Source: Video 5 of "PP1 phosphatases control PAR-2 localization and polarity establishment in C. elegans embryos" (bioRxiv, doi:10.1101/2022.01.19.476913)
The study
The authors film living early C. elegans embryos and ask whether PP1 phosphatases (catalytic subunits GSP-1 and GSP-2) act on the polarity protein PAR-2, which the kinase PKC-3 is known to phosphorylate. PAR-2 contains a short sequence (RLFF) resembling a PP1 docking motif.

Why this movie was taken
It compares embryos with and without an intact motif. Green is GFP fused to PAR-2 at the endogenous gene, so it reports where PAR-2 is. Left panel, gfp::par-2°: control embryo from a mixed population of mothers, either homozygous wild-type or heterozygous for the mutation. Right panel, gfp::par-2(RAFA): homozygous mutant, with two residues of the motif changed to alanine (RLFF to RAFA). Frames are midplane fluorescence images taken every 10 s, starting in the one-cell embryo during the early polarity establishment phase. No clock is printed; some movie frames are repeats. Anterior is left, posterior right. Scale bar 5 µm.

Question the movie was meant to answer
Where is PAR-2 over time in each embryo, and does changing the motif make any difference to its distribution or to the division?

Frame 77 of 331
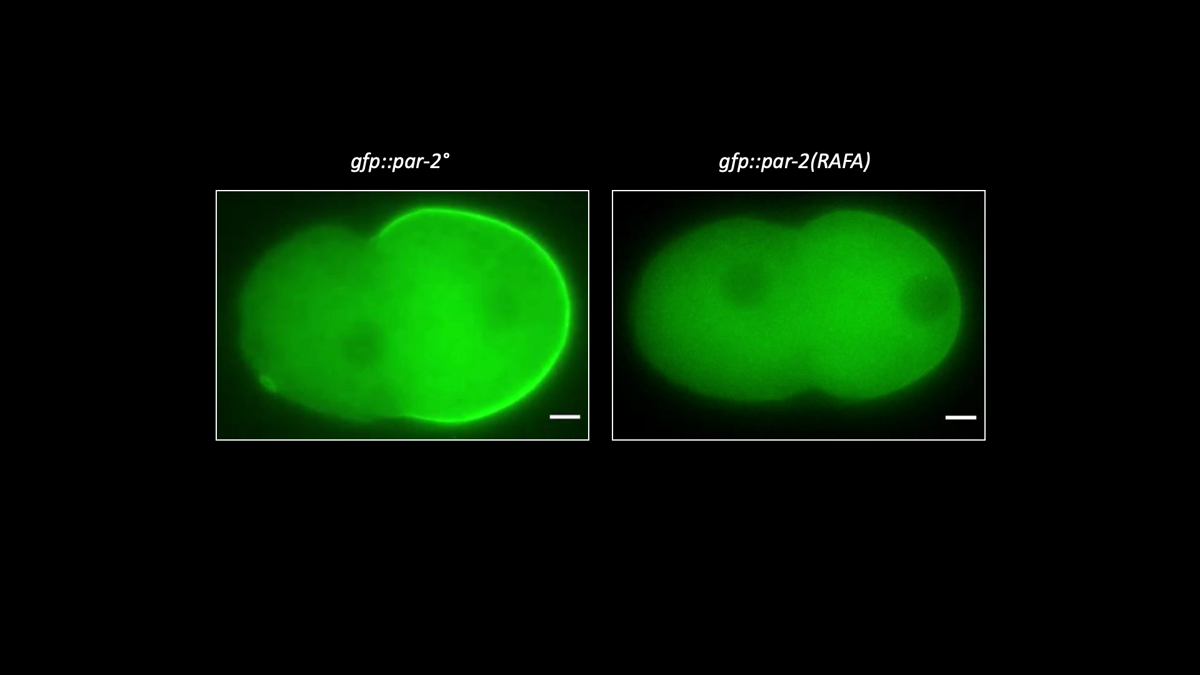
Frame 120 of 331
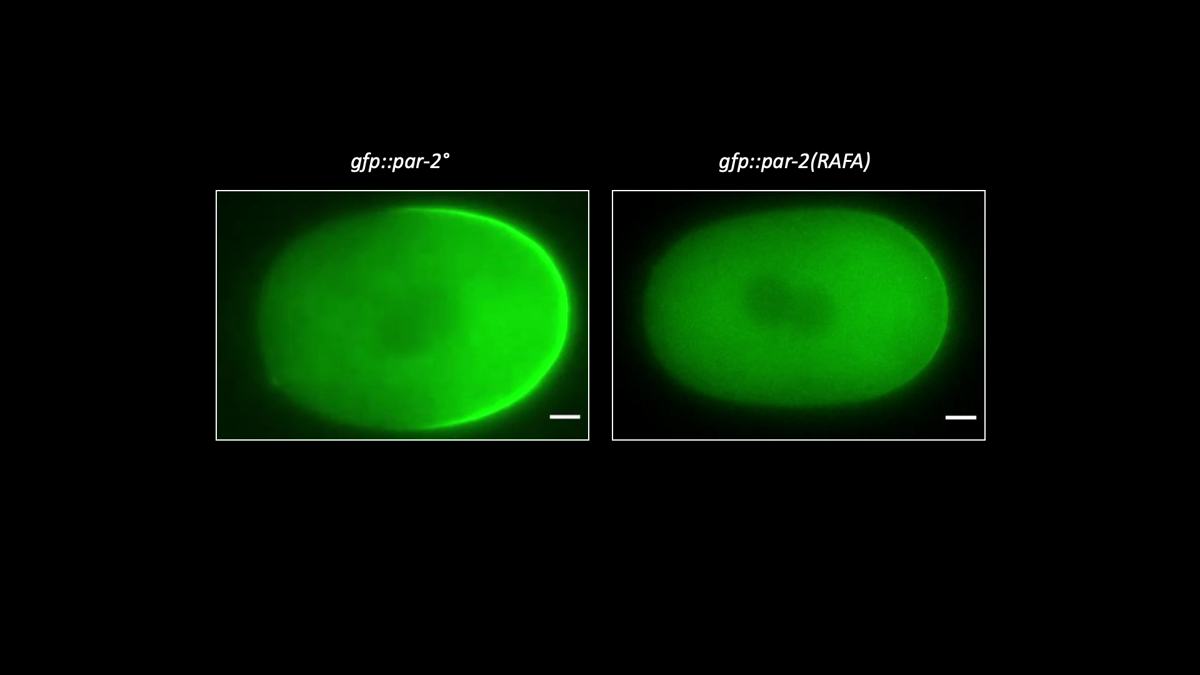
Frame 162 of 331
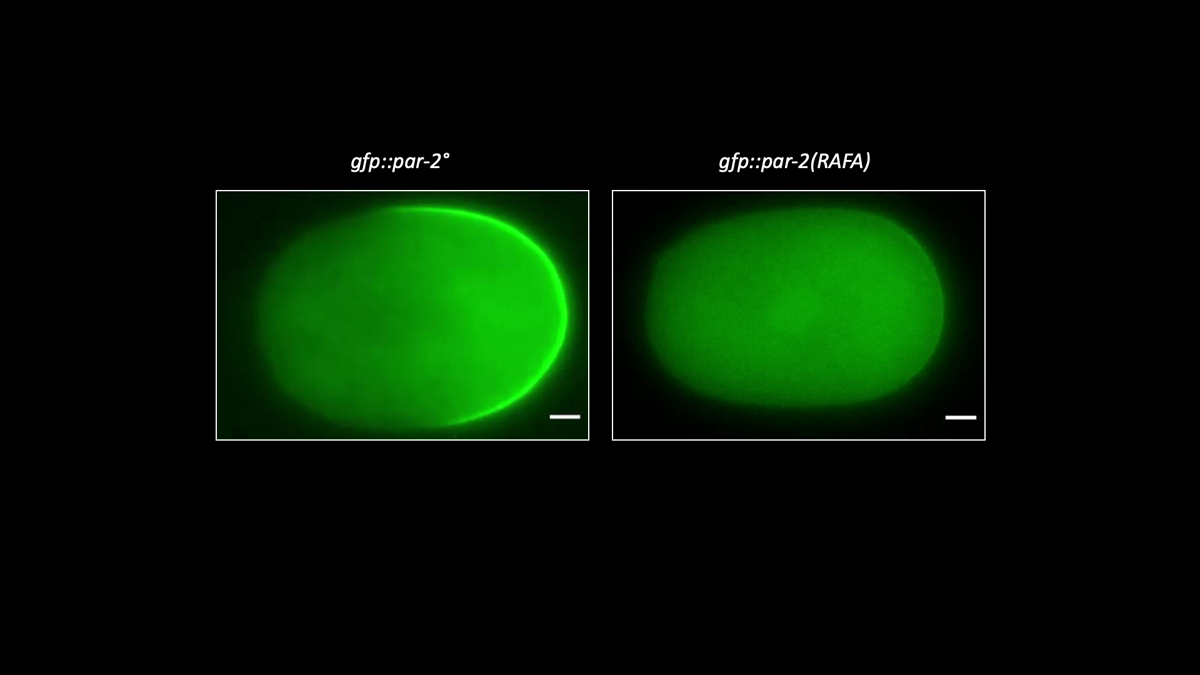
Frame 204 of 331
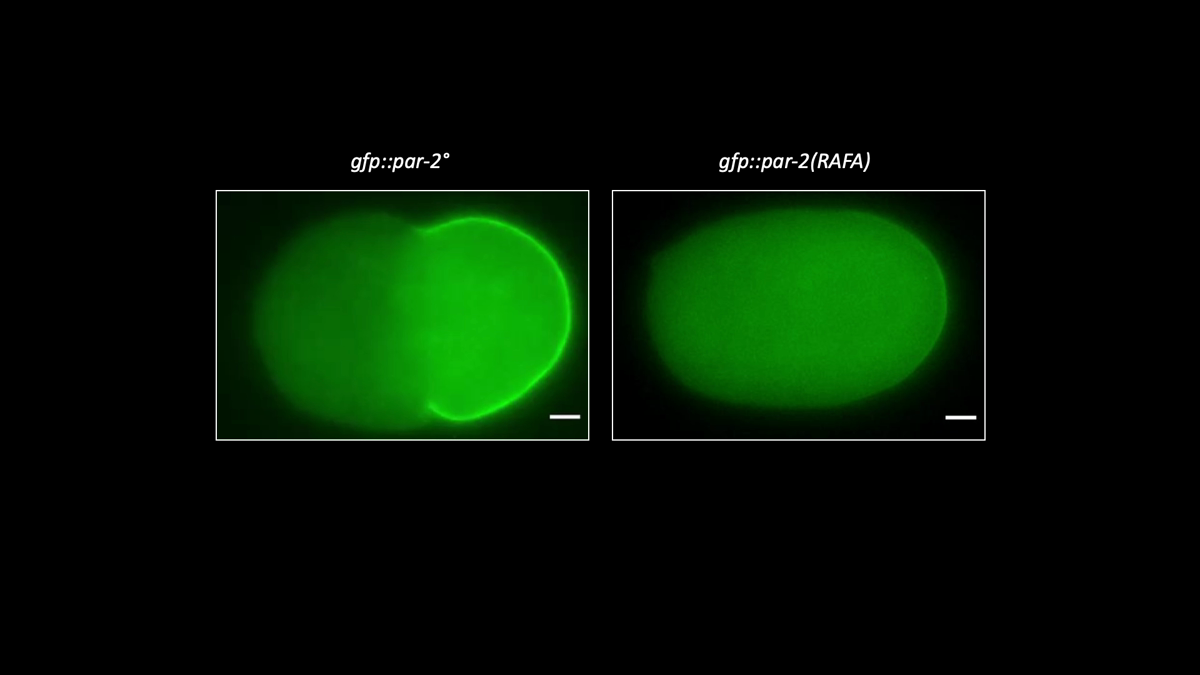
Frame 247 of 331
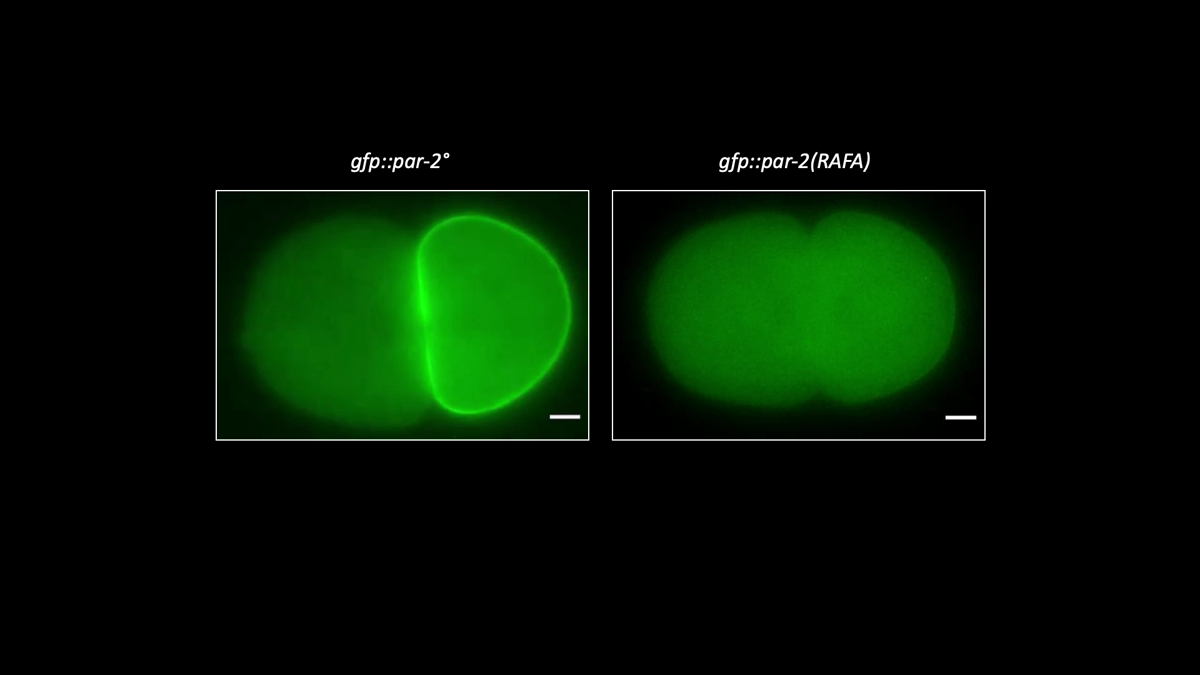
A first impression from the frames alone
Faint PAR-2(RAFA) posterior cap appears twice and is lost twice. Seen: a thin cap forms around pronuclear meeting (about 95-125), fades before the pronuclear outlines vanish, and a fainter one returns just before furrowing (about 199-208); no matching anterior cap is seen. Inference: docking-defective PAR-2 can still respond to a posterior cue, but loading is not stabilised. Two windows suggest that PKC-3 activity, microtubule proximity or other phosphatases vary with the cell cycle. The cap is only a few percent above cytoplasm, and the pole changes shape in both windows, so membrane becoming perpendicular to the focal plane could exaggerate or create it.

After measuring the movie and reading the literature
Mutant polarity protein briefly and faintly marks posterior pole
In one worm embryo whose PAR-2 cannot dock its phosphatase, PAR-2 still forms a faint rim at the back end for about two minutes while the two pronuclei meet, loses it before mitosis, and probably shows it again for about 20 seconds before the cell cleaves.

What is missing comes first: one RAFA embryo, no membrane marker, and neither PKC-3 nor microtubules imaged. The cause of anything below is untested.

PAR-2 marks the posterior membrane of the worm zygote and the kinase PKC-3 pushes it off. The authors propose that PP1 phosphatases restore it by docking on an RLFF motif. In the RAFA mutant the motif is broken and PAR-2 is mostly cytoplasmic. The first reader saw a faint posterior cap come and go twice.

The first appearance is there. A thin polar line is plain from about frame 97 to 128 and gone by 137, before the nuclear outlines vanish. The rim is 1.026 times the nearby cytoplasm, against 0.985 before and 0.983 after. Rim strength follows edge sharpness (Spearman 0.80), so I compared it with later images of equal sharpness: 12 of 12 first-window images read +0.6 to +4.9, 13 matched images -3.4 to +0.5.

The second is two images, frames 201 and 204, about 20 seconds before furrowing. Both read +1.7; three matched images read -0.8, +0.5 and -1.0. Against a wider baseline it falls to about one standard deviation. I put true loading at 55%. The bumps near 150 and 180 do not survive the test. The missing anterior cap means little, since that edge is much blunter.

Two phosphatase-depleted embryos in Video 4 do not show two windows. Class II keeps one cap without a gap. Class I, described as cytoplasmic, lacks a cap early but gains a clear one late, before cleavage, and keeps it. That favours late loading as a real event but contradicts a general early-loss-late sequence: 1 of 3 embryos shows it.

The authors already report the cap, citing this movie, and suggest that microtubules shield some PAR-2. Fig 4A appears to be this embryo and Fig 4E another with a fainter rim; the mean profile of 17 embryos has no peak. Fig S3 adds no RAFA time course. 

The likely account is ordinary: establishment cues load a little PAR-2, and PKC-3 removes it in maintenance. Loss in maintenance with recovery before furrowing is known for wild-type PAR-2 with short astral microtubules (PMC3080402). What is left as new is timing in one RAFA embryo and a late cap in one class I embryo. Many embryos with a membrane marker would settle both.

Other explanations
1. Pole geometry or focus sharpening a plain edge or a steady faint rim: about 15% for window 1, about 40% for window 2. For: Spearman 0.80 with edge slope; the pole moves as each window opens (346 to 338 px over 92-98; 331 to 333 over 198-204); in window 2 slope peaks (15-17) where the line does. Against: slope-matched images lack the line. Only a membrane marker would exclude it.
2. Cell-cycle control of PKC-3, PLK-1 or other phosphatases: about 15%; not separable here from the leading explanation.
3. Compression, sharpening or bleaching: under 5%; flanks and post-furrow frames under the same encoding lack the line. Note that Video 4 is visibly blocky.
4. Shadow of the sperm pronucleus lowering the reference: plausible for the polar spot near frames 40-65, not for 97-128.
5. For Video 4 class I: incomplete RNAi leaving enough phosphatase for late loading; not excluded.

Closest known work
Source preprint (opened): weak posterior cap in this movie; no timing.
PMC3080402 (passages opened), nearest: with short astral microtubules the PAR-2 domain forms normally, shrinks in maintenance in 5 of 10 rack-1(RNAi) embryos and recovers before furrowing as asters elongate. Same sequence in outline; differs in wild-type PAR-2 and shrinkage rather than loss. 
PMC3785961 (review, passages opened): microtubules shield PAR-2 from PKC-3; the cortical network changes at maintenance and reverts at cytokinesis. No PP1 mutant.
PMC12714725 (passages opened): SDS-22/PP1 follow-up; word search found no RAFA time course.
PMC11294563, PMC4319824, PMC5563072, passages opened: other PAR-2 mutants; anterior PARs at the posterior in par-2 mutants; PKC-3 displacing PAR-2.
PMC1761648 and PMC3208083 (primary papers): not in the open collection, not checked.
Left as new: only the timing in one RAFA embryo (loss before nuclear breakdown, brief probable return) and the late cap in the class I example.

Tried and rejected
First crops had wrong coordinates and were black. Threshold edge tracking failed for control embryos mid-movie and much of Video 4; replaced by steepest-fall tracking, which passes the positive controls. My earlier reading that class I has no cap at any time came from that failed tracking and was wrong: checks show a late one. Edge width too coarse. Polar spot at frames 40-65 set aside as likely pronuclear shadow. Missing anterior cap rejected as a strong control.

